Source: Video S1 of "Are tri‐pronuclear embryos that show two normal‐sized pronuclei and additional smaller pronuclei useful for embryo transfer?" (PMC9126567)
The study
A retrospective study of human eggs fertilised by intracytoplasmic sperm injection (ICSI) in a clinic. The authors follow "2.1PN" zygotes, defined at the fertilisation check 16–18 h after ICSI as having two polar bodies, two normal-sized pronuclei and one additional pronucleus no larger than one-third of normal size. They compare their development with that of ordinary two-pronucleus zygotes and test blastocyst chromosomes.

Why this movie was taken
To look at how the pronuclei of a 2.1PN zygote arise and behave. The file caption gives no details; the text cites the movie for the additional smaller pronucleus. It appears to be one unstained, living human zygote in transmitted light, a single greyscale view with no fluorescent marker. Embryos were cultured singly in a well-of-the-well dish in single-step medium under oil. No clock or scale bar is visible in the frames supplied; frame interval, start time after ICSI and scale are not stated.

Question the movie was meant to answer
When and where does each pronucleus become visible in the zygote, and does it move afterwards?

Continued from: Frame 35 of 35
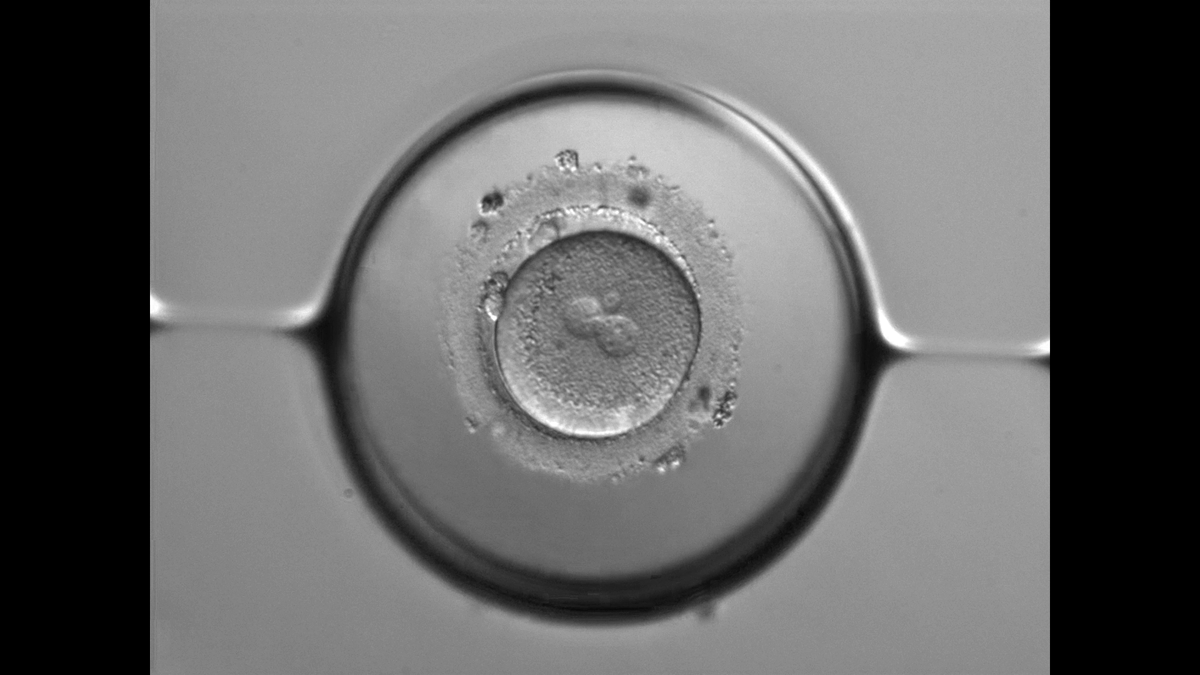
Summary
After ICSI, an egg finishes meiosis II, then wraps maternal and sperm chromatin in separate envelopes; nuclear import swells these into pronuclei. In other zygotes, dynein and microtubules bring them together. The movie gives no clock, so times are frame numbers; frames 1–24 are only six different images, each held for four frames, so frame counts overstate the early phase.

Through frame 25 this egg showed no definite pronucleus, only granular cytoplasm with a faint central clearing and loosely grouped inclusions that did not drift. At frame 26 the egg lost about 4% of its area and a pale perivitelline body appeared; by frame 30 it was rounded. It is probably the second polar body, but its extrusion was not caught. By frame 28 the inclusions had gathered deeper in the cell. The first pronucleus appeared off centre at frame 29 and swelled. A second large one was bounded and touching it by frame 31, and both moved inward. From about frame 31 granules withdrew from part of the cortex, leaving a clear halo. A small third pronucleus, faint from about frame 32, was ringed by frame 34 and distinct at frame 35. The movie ends before envelope breakdown or cleavage.

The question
Largely answered, in frame order. The first pronucleus appears at frame 29, away from the polar bodies, and moves gradually from 0.44 to 0.21 of the egg radius from the centre between frames 30 and 34, then stops. The second arises from the pale patch seen at frames 29–30, on the polar-body side of the first; it is bounded by frame 31 and shifts a smaller distance inward. The small one appears at about frame 32, against the second pronucleus and in the notch between the pair, and stays within a few per cent of the egg diameter of that site. Focus, unknown frame interval and missing clock limit timing, and parental origin stays unresolved.

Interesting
1. The small pronucleus was first seen beside the second large pronucleus, the one nearer the polar bodies. In another series 80% of small pronuclei were assigned to the maternal side by such position [PMC11224203]. A maternal origin is plausible here, with moderate to low confidence, because the large pair was already touching. Focal stacks at every time point, or parent-specific chromatin marks in donated research zygotes, would test it.

2. The coarse inclusions drew inward to a compact group at frame 28, then spread outward into an arc by frame 35, while finer granules left the cortex on the side facing away from where the first pronucleus arose. Microtubule transport from a sperm aster, or cytoplasmic flow, may move both. I am fairly sure of the movements, unsure of the cause. Organelle dyes and brief nocodazole treatment in research zygotes would test it.

3. The first pronucleus contains several probable nucleolar precursor bodies, whereas the second shows only faint granules at frames 32–33 and looks smooth at frame 35. The two may differ in maturation or parental origin, or the bodies may be out of focus. Confidence is low. Optical sections with nucleolar staining and parent-specific chromatin marks, such as H3K9me3, would test this.

